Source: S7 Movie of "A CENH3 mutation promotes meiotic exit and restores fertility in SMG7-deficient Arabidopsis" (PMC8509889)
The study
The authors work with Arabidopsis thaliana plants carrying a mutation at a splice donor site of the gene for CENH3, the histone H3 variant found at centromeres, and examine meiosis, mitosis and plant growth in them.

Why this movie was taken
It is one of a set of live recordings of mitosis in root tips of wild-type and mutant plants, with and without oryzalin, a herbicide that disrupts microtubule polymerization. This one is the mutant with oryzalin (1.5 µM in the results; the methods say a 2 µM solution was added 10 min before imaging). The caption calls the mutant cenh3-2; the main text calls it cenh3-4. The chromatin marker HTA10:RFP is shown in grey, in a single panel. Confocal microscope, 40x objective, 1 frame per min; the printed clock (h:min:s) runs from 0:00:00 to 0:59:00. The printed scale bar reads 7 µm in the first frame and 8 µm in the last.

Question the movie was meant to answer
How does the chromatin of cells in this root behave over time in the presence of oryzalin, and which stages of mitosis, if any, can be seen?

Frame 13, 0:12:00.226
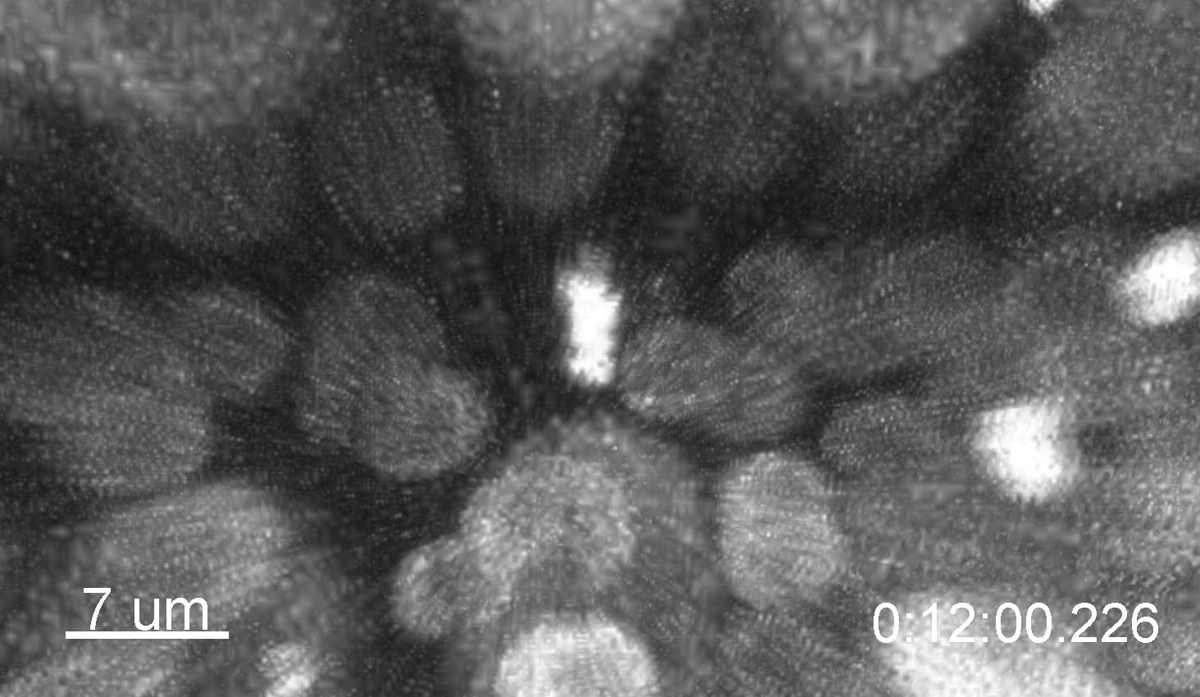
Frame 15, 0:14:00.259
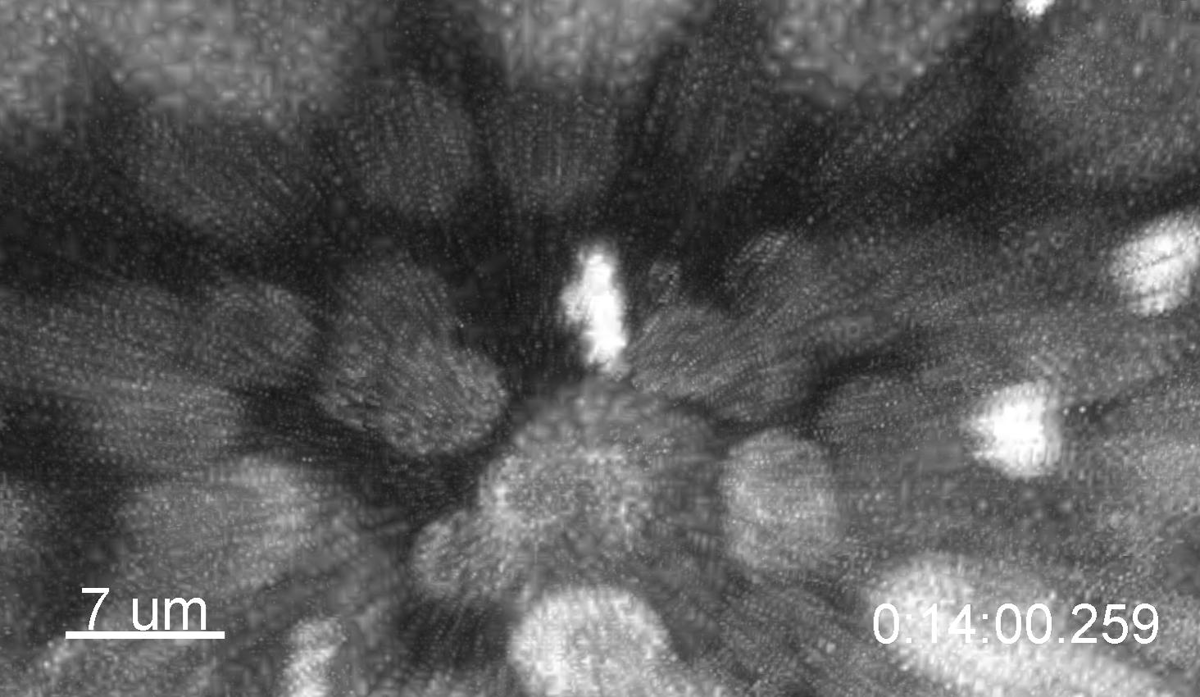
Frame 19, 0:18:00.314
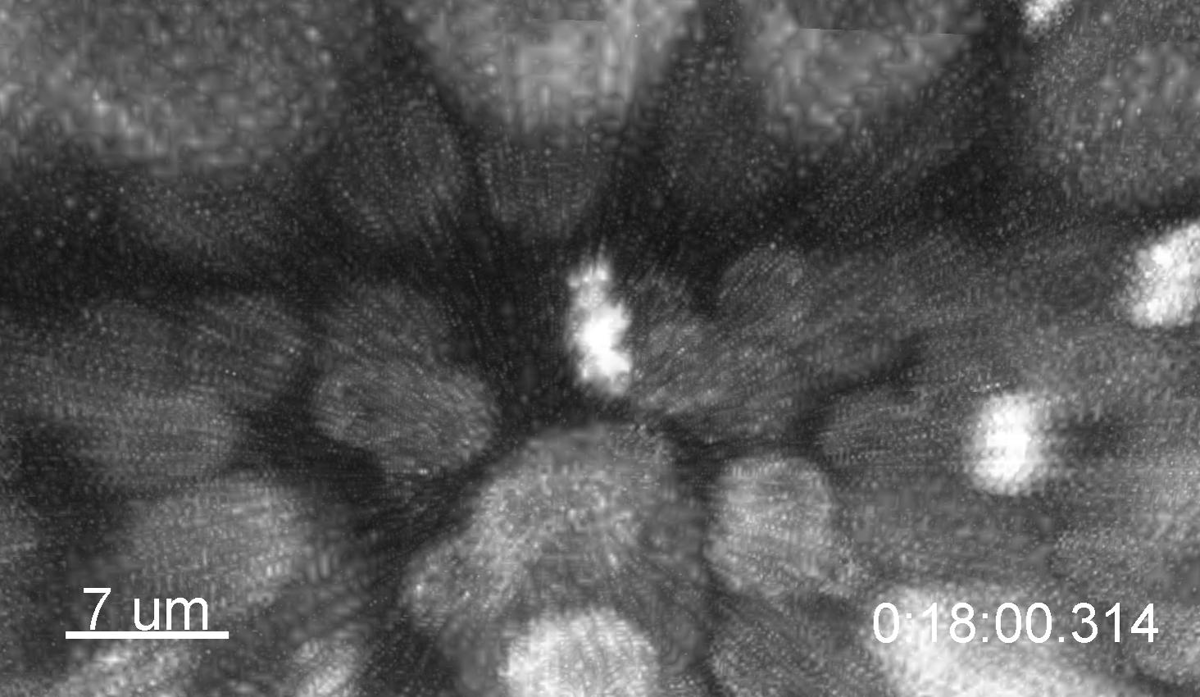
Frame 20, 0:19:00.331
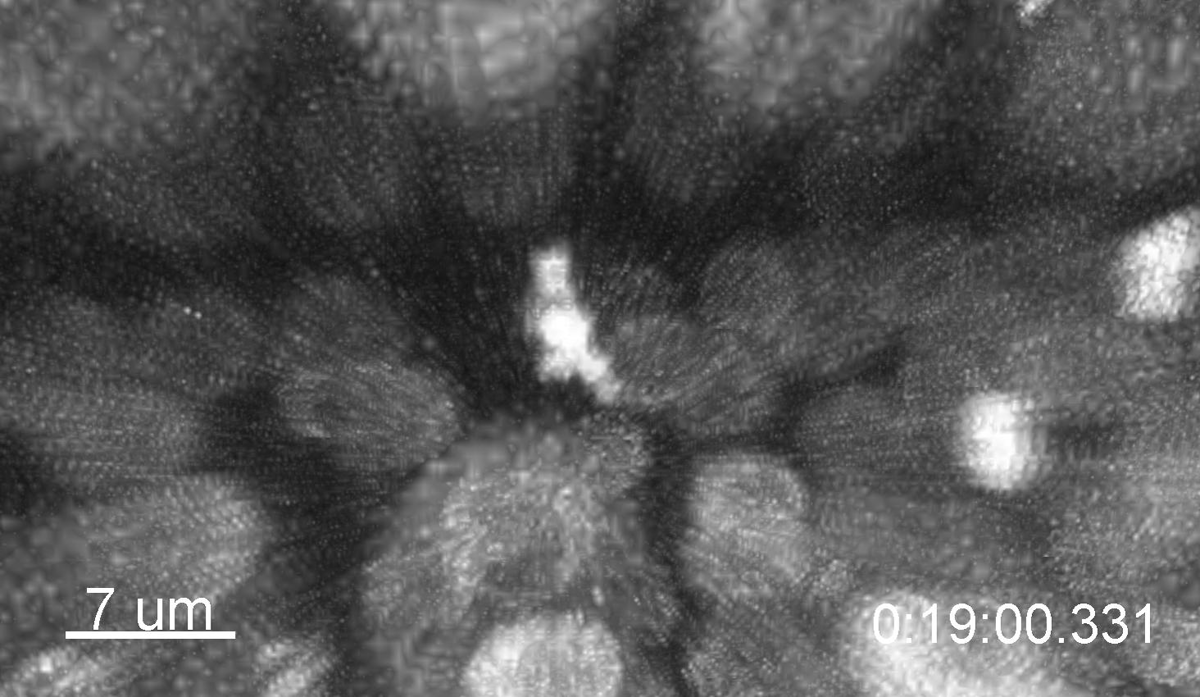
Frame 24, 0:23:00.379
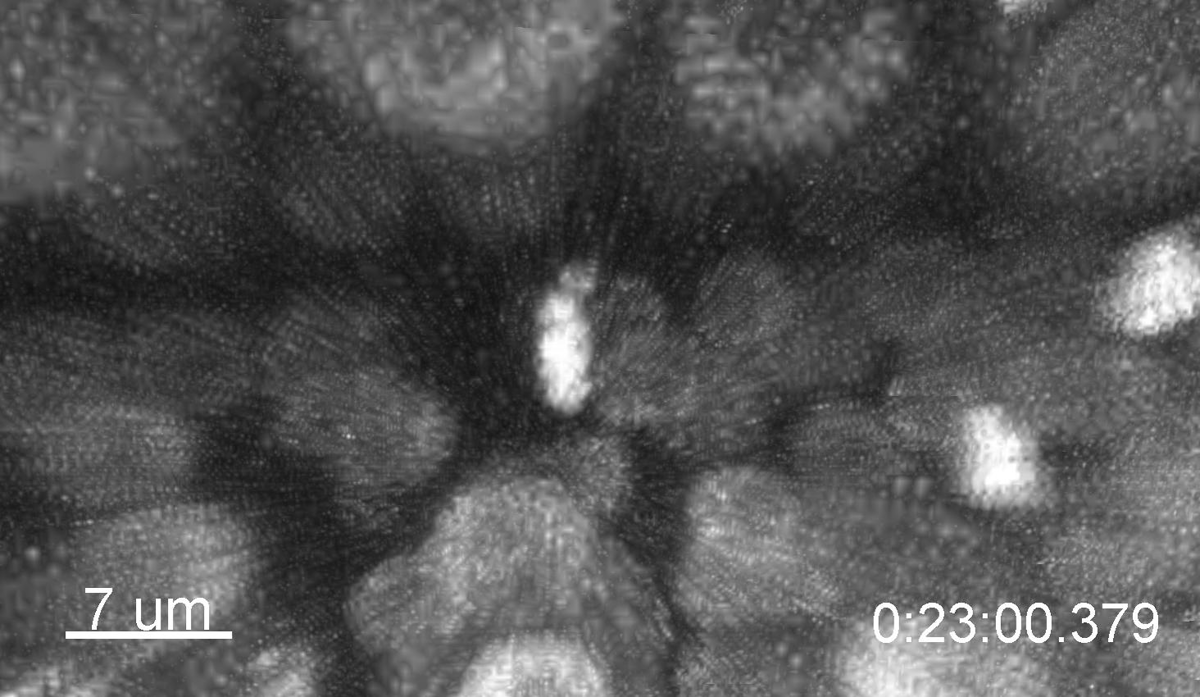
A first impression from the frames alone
The plate repeatedly loosens and recovers before it is finally lost. Shoulders, spreading or tails appear near 11, 14, 16, 19, 22 and 27 min, each followed within 1 to 2 min by a tidier bar, though recovery after 27 min is incomplete. This is neither a static arrest nor a simple collapse. Inference: kinetochores lose and regain attachment, or unbalanced pulls move individual chromosomes off the plate. The recurrence every few minutes may be irregular, and 1-min sampling cannot show a rhythm. Small focus changes may add to it.

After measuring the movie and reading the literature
Metaphase plate wobbles; last "tail" may be neighbour
In one root cell with weak centromeres and a microtubule drug, the row of aligned chromosomes changes outline from minute to minute for about 20 minutes, as the plates in the three comparison movies also do, and the "tail" at 27 minutes is more likely a second nucleus starting to divide behind it.

No test of cause is possible here: there is no centromere, tubulin or membrane marker, no separate stack, and only one mutant-plus-oryzalin movie. What follows is about one cell, compared with one cell in each of three control movies.

The nucleus breaks down near frames 2-3, one chromosome group lags at 5-6, and a compact bar stands by frame 9. Until frame 27 its outline changes from minute to minute. Two of six listed excursions are clear: a left shoulder with spreading at frame 17 and a bright tail at frame 20. Three are small (12, 15, 23). Solidity goes from 0.91 at frame 16 to 0.81 at 17 and 0.75 at 20, and is back to 0.91 only at 24, so recovery was slower than claimed.

Recurrence is not supported. Eight shape minima in frames 9-33 match the 7.7 expected of an unstructured series. Specificity is not supported either: frame-to-frame change in plate aspect is 0.066 here, 0.066 in treated wild type, 0.057 in wild type and 0.052 in the untreated mutant. Treated wild type spreads at frames 29-31, tidies and divides at 35. Against this, our cell has the lowest single solidity, and its width changes twice as much per frame as in the untreated mutant (0.100 against 0.048), though not more than in treated wild type (0.093). Wild type gives only five frames, soon after congression.

The 27-minute 'tail' is more likely a neighbour. A faint nucleus can be told apart there by frames 20-22; at frame 28 it is replaced by a ring that shrinks, as the central nucleus did at frames 2-4. The plate's bright area does not fall to match. But the reading is not secure: no measured brightening precedes frame 28, the signal there nearly triples rather than staying constant, and a clipped plate could hide a loss. We give it 70%. The central bar is lost later, about frames 34-38.

The paper already states that no stable plate forms and that cells arrest, and Fig 9D shows what appears to be this cell with a bar at 9 min, the tail at 19 and the ring at 29. One caution remains: Table 1 counts 12 of 12 cells without a metaphase, while the example shown forms a bar. Failure to maintain a plate during delay is known in human cells. What is left is a minute-by-minute description of one cell, ordinary by comparison with its controls.

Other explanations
1. Repeated loss and regain of kinetochore attachment, specific to low CENH3 plus oryzalin (about 15%). For: bright chromatin leaves the bar at frames 17 and 20 and returns; width changes twice those of the untreated mutant. Against: equal to treated wild type; extremum count of an unstructured series; no marker.
2. Tilt or view change as sole cause (about 10%; likely contributes). For: offset and scale jitter, perspective-like rendering. Against: one-sided shoulders and a tail; r=0.30 with view jump.
3. The 27-min ring is chromatin lost from the central plate (about 30%). For: touches the plate and stays with it to the end; sudden; ellipse signal nearly triples; plate clipping could hide a loss. Against: ring shape at the place of a visible nucleus, no matching fall of plate bright area.
4. Cohesion fatigue (under 10% for frames 12-27, because the shape recovers; untested for the loss at 34-38).

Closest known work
Nearest opened: PMC8509889 (source): same movie and what appears to be the same cell; no stable plate, arrest. Left as new: only the minute-by-minute description of the bar's outline in 1 cell.
PMC7803464 (opened): human cells in MG132; disturbing astrin-Plk1 affects metaphase plate maintenance (wild-type construct held a plate 434±310 min). Same: a formed plate is lost under delay. Differs: human cells, other protein, scores first loss.
PMC3149067 (opened): human cells held in metaphase scatter chromosomes, starting with a few masses leaving the plate, by partial cohesion loss. Differs: species and cause; recovery not described in the passages read.
PMC12526889 (opened): Arabidopsis kinetochore and checkpoint proteins, live root imaging; no comparable excursions in the passages read.
PMC5372006 (abstract only): congression and maintenance are separable.

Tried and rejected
Absolute thresholds merged the plate with neighbours or chose wrong objects in frames 15 and 18; replaced by a tracked relative threshold. First registration failed with an error; redone. Rhythm sought and not found. Pre-28 rim brightening of the neighbour sought in p95 and CV: not found. Duplicated frames excluded. The bright lower-right body was considered as a second treated mutant cell but is too blurred to score. Searches found nothing closer in plants. All 40 calls are used, so no further test could be added.

